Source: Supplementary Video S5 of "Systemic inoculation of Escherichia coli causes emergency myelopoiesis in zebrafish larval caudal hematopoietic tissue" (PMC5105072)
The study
The authors inject Dsred-labelled, non-pathogenic Escherichia coli into the bloodstream of 2-day-old zebrafish larvae and examine how blood cells and their progenitors respond in the caudal hematopoietic tissue (CHT), a transient blood-forming site in the tail between the caudal artery and the caudal vein.

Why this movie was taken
It follows macrophages in the CHT of a living, anaesthetised, E. coli-injected Tg(mpeg1:eGFP) larva, mounted in agarose. Green is eGFP driven by the mpeg1 promoter, which labels macrophages; red is Dsred-labelled E. coli, and overlap of the two looks yellow to orange. Single panel, confocal (20x objective). Filming runs from about 1 to 1.5 days after injection; the methods give one image about every 5 min. The printed clock, apparently hours:minutes from the start of filming, runs from 00:00 to 11:19. The scale bar is probably 20 µm (value given for the matching figure). No uninjected control is shown in this file.

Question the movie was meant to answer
What do mpeg1-GFP cells in the CHT do during this period after infection, and do their number, GFP brightness or relation to the bacteria change?

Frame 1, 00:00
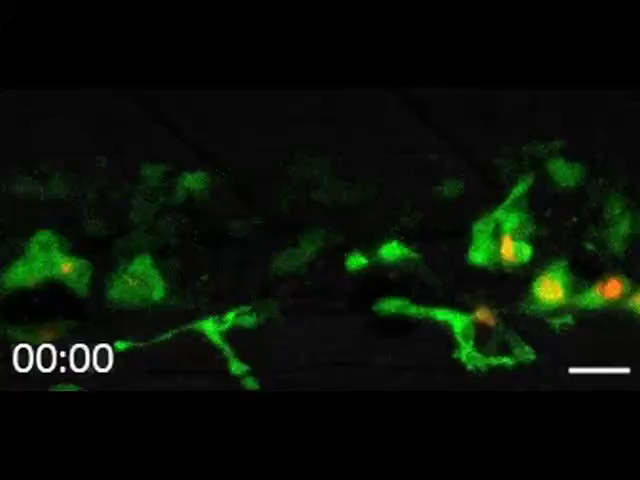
The caudal hematopoietic tissue is a temporary blood-forming niche in the tail, where stem and progenitor cells lodge among stromal cells and a venous plexus between the caudal artery and vein. Macrophages live here too. In zebrafish larvae they are known to take bacteria from the blood, digest them in phagosomes and release cytokines that can shift progenitors toward myeloid output. The movie asks how these cells fare a day after a non-pathogenic E. coli load: whether they move, multiply, clear their cargo or die.

At the start, the macrophages already appear to have captured bacteria. Several bulky, rounded cells hold Dsred as compact masses largely enclosed by mpeg1-GFP cytoplasm; some masses are several micrometres across, too large for one E. coli, so they are probably packed phagosomes. Dsred resists degradation, so the signal cannot show that the bacteria are alive. I see little clearly free Dsred, consistent with earlier uptake from the circulation.

The population is mixed. Other macrophages are slender and branched with little or no cargo, a shape suited to crawling or probing tissue, while fainter cells may express less mpeg1-GFP or lie out of focus. Without an uninjected control, this frame cannot show whether macrophage number or brightness has already changed.

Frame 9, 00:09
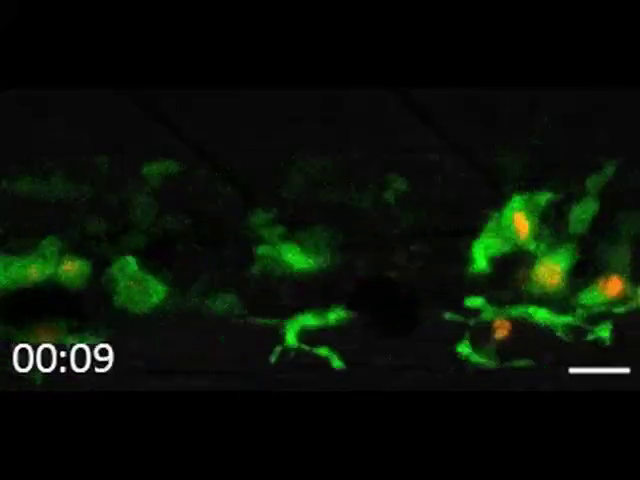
Two modes of macrophage behaviour now separate: roaming and holding cargo. The slender, branched macrophage at lower left crawls along the CHT, drawing in its long rear process while its front advances; taking the bar as 20 µm, its branch point moves about 28 µm in 9 minutes, mostly in the second half. Actin-driven protrusion with rear contraction probably powers this. The heavily Dsred-loaded cells largely stay put, though one changes outline repeatedly around its compact mass. Cargo may slow them, or they may be resident cells.

The bright central macrophage stretches toward a loaded neighbour, then is no longer seen there. It may have joined that neighbour or left the focal plane; this sampling cannot tell.

At lower right, the looping macrophage reshapes around a Dsred mass that finally lies apart from its bright processes. This qualifies my earlier reading of general enclosure: the mass may sit in a dim, mpeg1-GFP-low cell or vacuole, or outside macrophages. I see no clear division, death or bacterial clearance.

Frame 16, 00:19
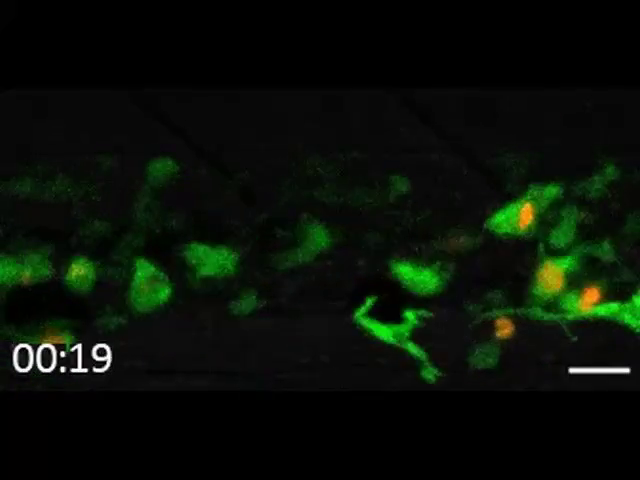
The CHT macrophages keep patrolling, and bacterial cargo does not spread visibly between them. The slender macrophage stretches to about 60 µm, then pulls in its long rear process within the next 5 minutes; its body advances about 30 µm in 10 minutes, matching its earlier pace. Its arms now reach a rounded, opaque body that stays black in the transmitted-light background, probably a melanophore of the ventral stripe that larvae carry along the tail (PMC3664566). The arms stay bright across this pigment cell, so the macrophage probably crawls on its near side instead of around a gap in the tissue.

A compact macrophage without obvious Dsred appears beside the loaded cell, whose long extension is gone. This is probably the bright cell lost earlier, so close contact or overlap now seems likelier than lasting fusion. Farther left, a brighter and a dimmer macrophage separate; overlapping cells parting explains this better than division, since no mitotic rounding is seen.

The looping macrophage withdraws its lower processes, yet the neighbouring Dsred mass stays put. That argues against the mass being this cell's cargo; the dim macrophage beside it might be involved. Elsewhere, loaded cells reshape but retain Dsred, with no clear clearance.

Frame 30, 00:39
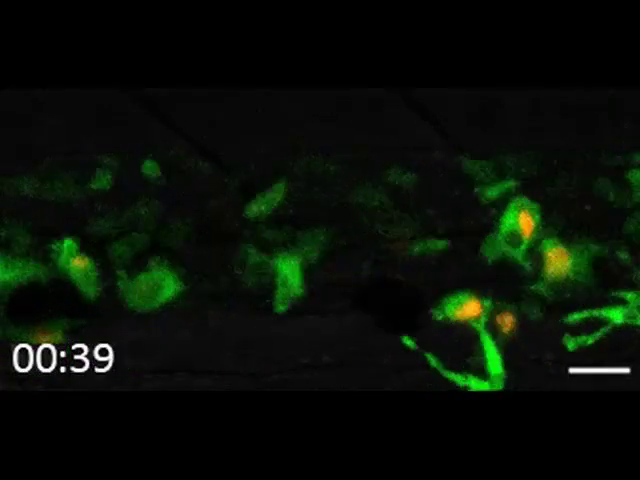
Carrying bacteria does not stop a macrophage from moving. A Dsred-loaded cell beside the looping macrophage crawls about 40 µm in 20 minutes, roughly 2 µm/min, with its cargo compact throughout. This weakens my suggestion that cargo slows these cells. The mass first overlaps the looping cell's bright arm, then ends up in a separate, rounder macrophage as that arm withdraws. Two overlapping cells parting seems likelier than cargo transfer, though 5-minute sampling cannot exclude a handover.

The travelling cell brushes past the stationary Dsred mass, which remains where it was. Touching in projection therefore did not lead to uptake. The mass may lie at another depth or already be inside a dim cell.

The slender macrophage curls over the pigment cell, its GFP undimmed there, gathers itself, then sends a long arm up to the loaded cell; this may be contact-guided probing or simple overlap. The compact central macrophage probably migrates away from the loaded group. I see no clear clearance, division or death.

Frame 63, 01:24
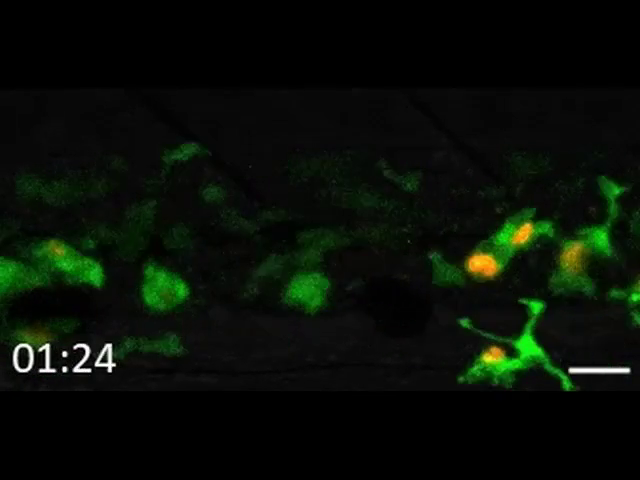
The loaded macrophages keep their bacterial cargo while changing neighbours. One holds its Dsred mass within about 10 µm for 35 minutes as the slender macrophage stretches across it and over the pigment cell. The slender cell then separates without the Dsred, arguing against transfer. The carrier is still in place at 01:19; by 01:24 a matching mass lies about 20 µm away, beside the upper loaded macrophage. If it is the same cell, a long pause ended in a run near 4 µm/min, faster than the carrier runs seen so far. The two masses remain distinct, so contact or overlap fits better than fusion.

I called the lower Dsred mass stationary, but it drifts about 12 µm with a dim mpeg1-GFP cell attached, so that cell is probably its carrier. A bright, branched macrophage, probably the slender one, now spreads over or around it; uptake of the mass, or of its host, is possible but unproven.

Two macrophages farther left round up without dividing, which may mean pausing. No loss of Dsred is clear.

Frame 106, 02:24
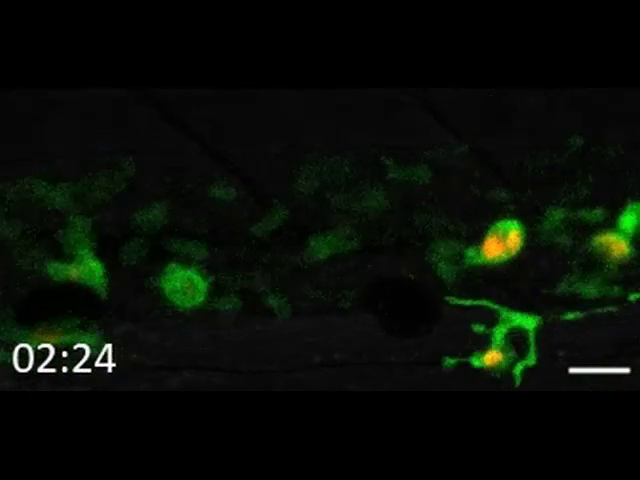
A loaded pair of macrophages has become one compact unit while unloaded macrophages keep passing through. Two Dsred masses, about 16 µm apart at 01:24, close to roughly 6-9 µm and share one rounded, tailed mpeg1-GFP outline, already forming at 01:29. Nearly an hour of such closeness weakens my preference for passing overlap; one macrophage engulfing the other, fusion or tight adhesion are all possible. The masses stay distinguishable, so their phagosomes have probably not merged.

The branched macrophage leaves the lower Dsred mass by 01:44 without taking it, so that first contact was not uptake; the dim cell keeps its cargo. By 02:14 a similar macrophage, perhaps the same one, enters from the right. Its front advances about 28 µm in 10 minutes, and bright processes now arch over and around the mass. This may be repeated inspection, or the start of engulfment.

Another Dsred-loaded macrophage enters by 01:49 and is gone by 02:09, so traffic alone alters local counts. The loaded macrophage beside it shifts about 14 µm between 02:04 and 02:14 with its Dsred aboard. The rounded macrophage farther left has still not divided.

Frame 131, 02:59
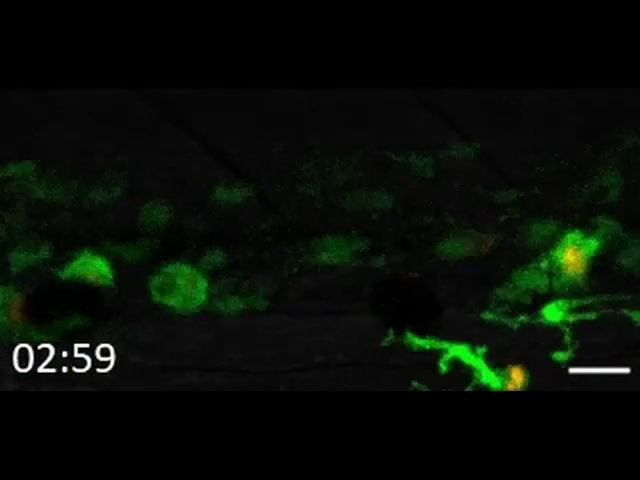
The branched macrophage now closes around the lower Dsred mass, going further than its earlier visits. It spans about 65 µm at 02:34, then within 5 minutes gathers into a body under 20 µm wide around the mass and holds it until at least 02:54. Such wrapping fits engulfment of the dim carrier or its cargo, probably through actin-driven protrusion and contraction. By 02:59 the macrophage is long again, with the Dsred at one end. It may be carrying the mass or letting it go; close overlap with a separate carrier also remains possible.

The two-mass unit stays compact until 02:49, then is gone one scan later, at 02:54. So abrupt a loss suggests departure or a change in depth, rather than digestion. The neighbouring loaded macrophage sharpens and its Dsred nearly doubles in brightness between 02:44 and 02:59, which would also fit a shift in the depth being imaged. Another bright macrophage has meanwhile entered from the right, trailing long processes.

The rounded macrophage farther left broadens from about 14 to 19 µm and shows a darker interior, perhaps a nucleus or vacuole. It may be spreading, or sectioned at another level; it has still not divided.

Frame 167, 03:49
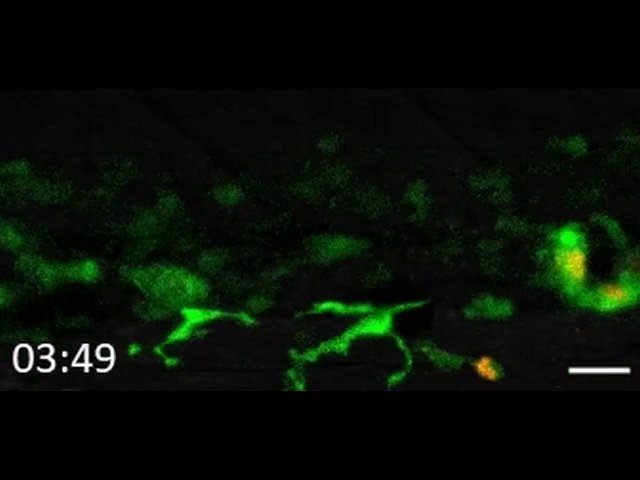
The branched macrophage did not keep the lower Dsred mass, so its earlier wrapping was inspection or failed engulfment rather than uptake. At 03:04 only a thin process links the two; by 03:14 the macrophage has gone, leaving the Dsred in the dim mpeg1-GFP cell. That cell later stretches to about 26 µm with its cargo at one end, so the carrier is intact and still reshapes.

Freed, the macrophage travels about 70 µm along the CHT by 03:24, nearly 3 µm/min, then slows and stalls by the rounded macrophage, perhaps probing it. The second branched macrophage slides over a dimmer cell, leaves it behind, and advances about 35 µm between 03:24 and 03:39 before pausing with its arms over the pigment cell. Those arms stay bright against the opaque body, so this cell, too, lies on its near side. Both follow a similar course, suggesting a shared tissue path or cue.

By 03:49 a second loaded macrophage meets the one at right around a dark gap, their cargoes distinct. Dim mpeg1-GFP cells in the dorsal CHT are now sparser than at the start: their area has fallen from about 16% to 6-7% of that region. The rounded macrophage flattens and dims without dividing.

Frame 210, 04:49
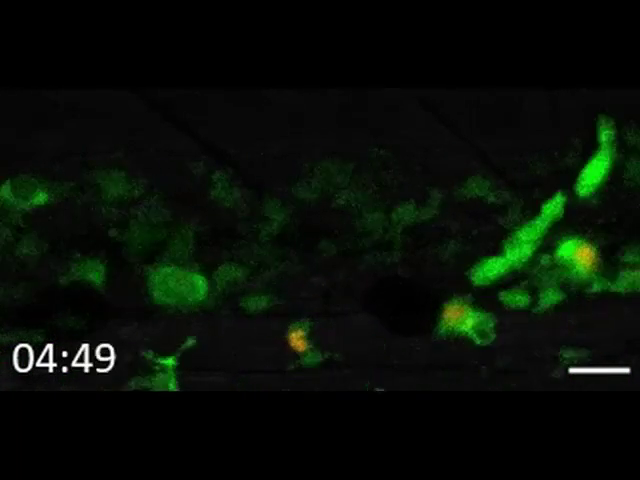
The macrophages carrying bacteria are now the travellers. The dim carrier, nearly sedentary until now, crawls about 60 µm along the CHT between 03:49 and 04:39, then pauses, its Dsred still compact. A branched macrophage's arm touches or overlaps it around 04:29 and then withdraws without the cargo, repeating the earlier failed captures.

The loaded pair separates by 03:59, each member keeping its own Dsred, so that meeting was temporary contact. One stays and rounds up; the other probably makes a run of about 30 µm between 04:29 and 04:34, near 6 µm/min, that places a loaded cell beside the pigment cell, where it stops. A ring-shaped mpeg1-GFP outline beside it at 04:49 may be a vacuole or an engulfed unlabelled cell.

Two bright, unbranched macrophages without visible Dsred, about 40 and 25 µm long, appear end to end by 04:49. Their smooth shape suggests squeezing along a vessel or tissue cleft, although fast movement during scanning could exaggerate it.

A dim cell nearby resolves into two small bodies by 04:29: division or two cells parting. The rounded macrophage has re-rounded, undivided.

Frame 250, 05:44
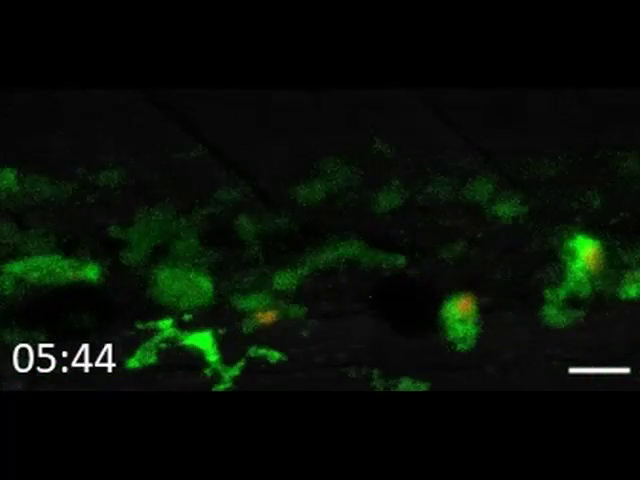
The loaded macrophages now differ in movement. The dim carrier wanders without making headway: its Dsred mass swings through about 80 µm of path between 04:49 and 05:44 yet ends only about 13 µm from its start, with repeated reversals. This looks like local searching rather than the directed run of the last hour. Around 05:14 its tail meets or overlaps a branched macrophage entering from below, but it again leaves with its cargo.

The loaded macrophage at right stays anchored while extending and retracting processes. Its Dsred dims after 04:54 although its mpeg1-GFP stays bright. Digestion is possible, but so is the phagosome turning out of the optical section.

The ring beside the other loaded cell is gone by 04:54, so it was probably a passing neighbour or short-lived vacuole, with no evidence of lasting engulfment. The elongated pair also breaks up, but one member can probably be followed: a bright, unloaded macrophage passes the dorsal edge of the pigment cell at 04:54-04:59, still about 24 µm long, lies about 30 µm farther on at 05:04, rounds up by 05:09 and is lost by 05:14. Some 6 µm/min followed by a pause fits rapid crawling better than carriage in flowing blood. The rounded macrophage remains undivided.

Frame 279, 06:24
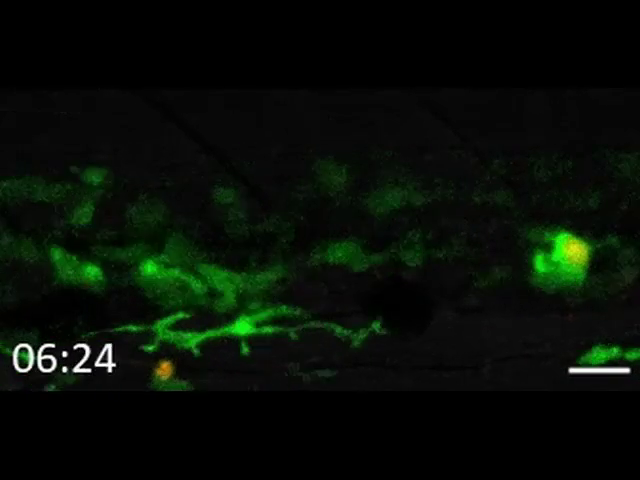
The dim carrier escapes contact with a branched macrophage once more, still holding its bacteria. Its Dsred lies along one of that cell's arms from 05:54 to 06:04, then jumps about 18 µm in 5 minutes and slows on the ventral side, a net move near 37 µm. Freed or not, the branched macrophage then shifts its body about 20 µm toward the pigment cell and spreads thin arms over almost 100 µm, probably probing tissue; two overlapping cells could add to that length.

The loaded macrophage at right draws into a compact cell with a bright, round Dsred mass, so its earlier dimming was probably a change of focal plane, not digestion. The other loaded cell vanishes between 05:49 and 05:54, too abruptly for clearance; it left the plane or, less likely, joined the right-hand cell.

An elongated macrophage runs about 30 µm along the ventral edge, then reverses, so its path is not one-way. The rounded macrophage loses its smooth outline by 06:24, through spreading or overlap, without clear division.

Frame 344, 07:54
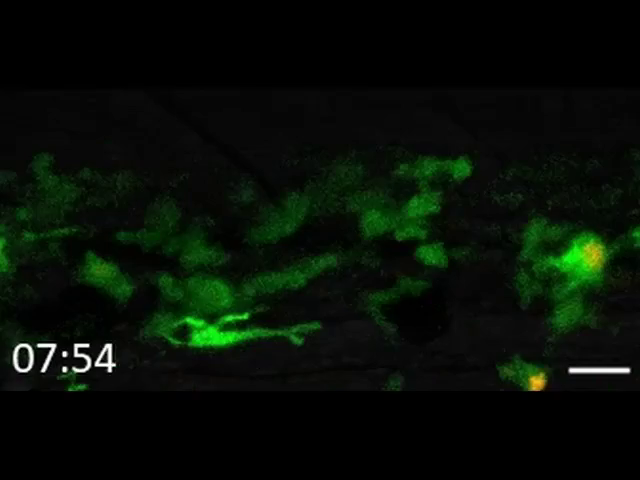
The dim carrier switches from hesitant crawling to a fast run, so a day-old bacterial load still does not limit its motility. It pauses until 06:39, creeps about 30 µm by 07:24, then covers about 100 µm of path in 30 minutes, skirting the pigment cell and turning onto the ventral side. Its compact Dsred, with a dim mpeg1-GFP body attached, can be followed in every scan. It accelerates along the way, the last 29 µm falling between 07:49 and 07:54, near 6 µm/min and among the fastest carrier steps so far.

The 100 µm branched cell was probably two overlapping macrophages, since two bright bodies are distinguishable at 06:39. A branched macrophage returns from the left by 07:24, its arms looping around dark spaces about 10 µm wide, probably probing around unlabelled cells or forming large cups.

The right-hand loaded macrophage stays anchored with compact Dsred while reshaping its arms. Faint Dsred shows in two dim macrophages at left, perhaps small, deep or partly digested cargo. Dim mpeg1-GFP cells become more conspicuous in the dorsal CHT, their area rising from about 16% to 24% of that region while the anchored macrophage does not brighten. Arrival, local brightening or focal drift could explain this, and I see no clear division.

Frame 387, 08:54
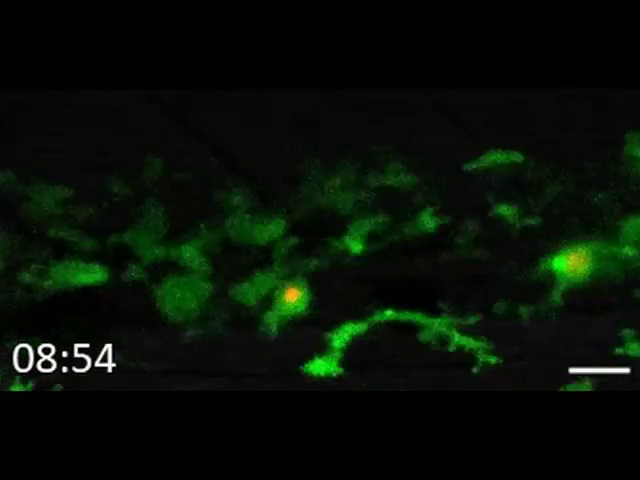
A loaded macrophage apparently makes fast relocations separated by a pause, so bacterial cargo still permits stop-and-go crawling. A second Dsred mass lies against the anchored right-hand macrophage at 08:04, a similar one is about 37 µm away at 08:09, and by 08:14 it reaches the edge of the pigment cell, where it waits. It almost fades out at 08:24, and a matching mass appears about 45 µm farther left at 08:29. If this is one cell passing behind the pigment, its fast steps reached 7-9 µm/min; different carriers crossing the optical section would look similar. The last carrier then stays rounded in place for 20 minutes or more with its Dsred compact. Meanwhile the ventral carrier hardly moves until 08:49 and is then lost at the field edge.

The branched macrophage shifts its body about 37 µm by 08:24, then anchors there. It withdraws its long rear arm only after 08:44, while its front arches across the pigment cell at full brightness, so it lies on the near side and probably at another depth from the carrier.

Dorsal mpeg1-GFP cells are at their most conspicuous, covering about 30% of that region by 08:54; arrival, brightening or depth could contribute. Small round mpeg1-GFP bodies, about 7 µm wide, appear briefly at 08:24; they could be cell fragments or processes cut in cross-section, so death remains unproven. The rounded macrophage is still undivided.

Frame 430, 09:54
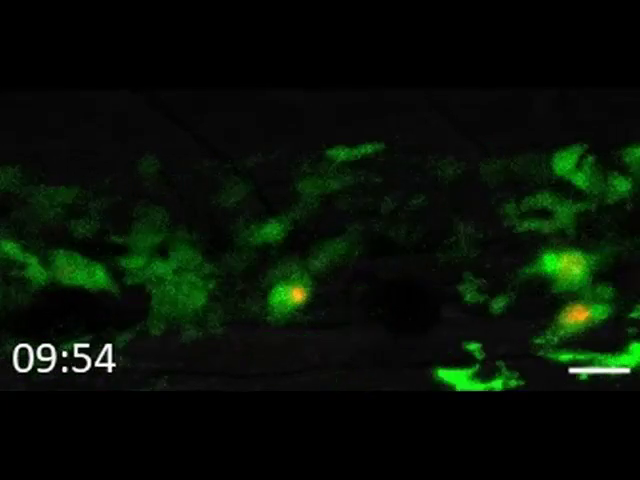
Branched macrophages keep inspecting loaded ones without taking their bacteria. A branched cell entering from the lower left pauses around 09:14-09:24, reaches an arm to the central carrier, then brings its body about 36 µm forward to lie against or beneath it at 09:34. By 09:44 it has moved on, spanning about 80 µm, and the carrier keeps its compact Dsred almost in place for the whole hour. A cell like it lies about 45 µm farther along at 09:54, so this ventral route is probably shared tissue guidance. The arching macrophage gathers into a roughly 30 µm cup at 09:24, then is lost from view.

Loaded cells also cross the field edge. A carrier, probably the ventral one, reappears about 30 µm farther right at 08:59 and slips out by 09:09. Another, perhaps the same cell returning, enters by 09:29 and shifts back and forth, netting only about 1 µm/min, to lie near the anchored macrophage, their cargoes distinct. The anchored cell's Dsred now looks diffuse beside this newcomer's; partial digestion or greater depth could explain that. The dorsal mpeg1-GFP signal begins to subside. The rounded macrophage spreads irregularly or is overlapped by neighbours, and I see no clear division or death.

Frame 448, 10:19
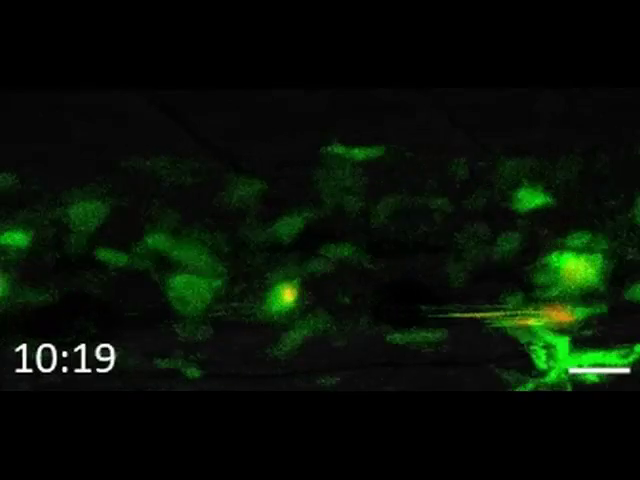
The loaded newcomer at right wavers without leaving: its Dsred mass shifts back and forth by up to about 9 µm between scans until 10:14, while the cell alternates between elongated and angular shapes. At 10:19 thin streaks carrying both Dsred and GFP run about 35-45 µm from it along the scan lines, while its main mass stays put. A short displaced dash also appears on those same scan lines far from this cell, so a brief twitch of the larva during the scan is the likeliest cause; loaded material swinging in vein flow remains possible. This is not proof of rupture or released bacteria.

The very bright ventral macrophage, with no visible Dsred, gathers and re-extends its front, then by 10:19 raises a thick arm to the newcomer's edge. This may be another inspection, or overlap in depth.

The central carrier briefly grows a tail at 10:04, then re-rounds with a smaller-looking Dsred spot, through digestion or focus. The anchored macrophage broadens but keeps diffuse Dsred. The rounded macrophage regains a smoother outline, undivided, so its irregularity was probably overlap.

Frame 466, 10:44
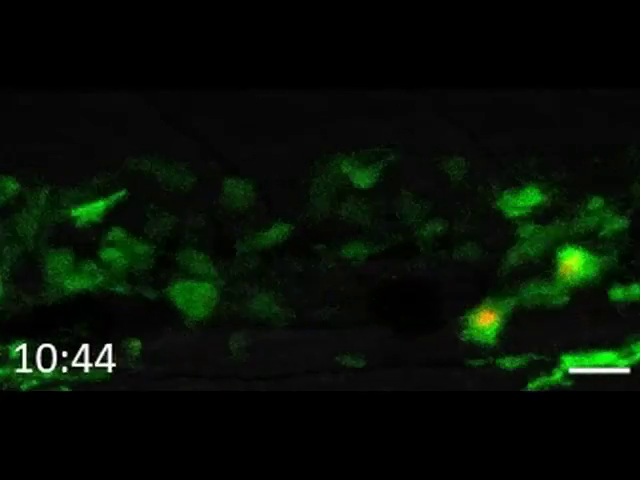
The central carrier ends its long pause with a fast run, so this macrophage stayed motile with its bacteria aboard. It extends a process to the left at 10:24 and draws its cargo that way by 10:29, fitting front-led crawling. Its probable Dsred mass then covers about 50 µm in 10 minutes, roughly 5 µm/min, passing across the rounded macrophage without leaving cargo there. The Dsred fades along the way and is lost by 10:44; a change in depth is likelier than digestion that quickly.

The newcomer at right was not ruptured: the streaks are gone by 10:24, and it crawls about 21 µm toward the pigment cell with compact Dsred. The bright ventral macrophage withdraws its arm and flattens along the ventral edge by 10:34 without the cargo, another contact without capture.

The anchored macrophage shows a bright 6 µm GFP body at its edge at 10:24–10:29, perhaps a fold, fragment or small neighbour. It then contracts, and its Dsred looks more compact again, weakening my suggestion of digestion. The rounded macrophage remains undivided.

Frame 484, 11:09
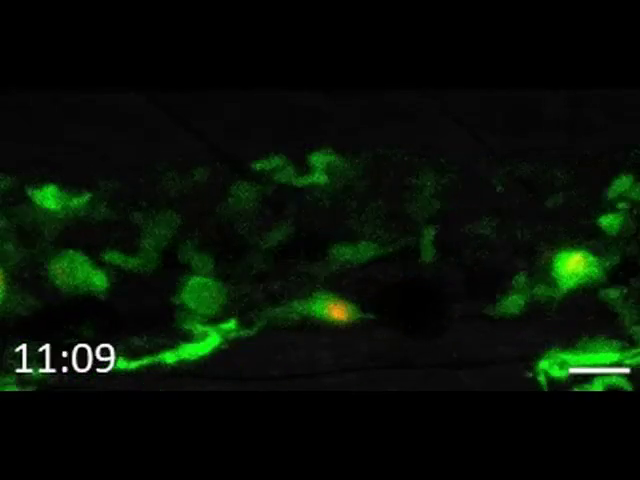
The loaded newcomer crosses the tissue with its bacteria aboard, and its shape shows how it crawls. It shifts about 7 µm by 10:49 and disappears near the round dark area. A matching cell emerges on the far side at 11:04, some 30 µm on, and advances another 13 µm by 11:09. That is 2–3 µm/min, within the range of earlier carriers. Its Dsred rides at the rear while a thin process reaches about 30 µm ahead, fitting actin-driven front extension with bulky phagosomes trailing. The gap may mean a dive in depth or shading by an overlying pigment cell, so identity is only probable.

A very bright macrophage without visible Dsred enters along the ventral side from the left, sheds its small side buds by 11:09, and brings its front near both the carrier and the rounded macrophage; no uptake is seen. The anchored macrophage rounds up, retaining Dsred. The rounded macrophage briefly looks enlarged at 10:59, probably through overlap, and remains undivided. Faint Dsred shows in a dim macrophage at left, perhaps the lost central carrier.

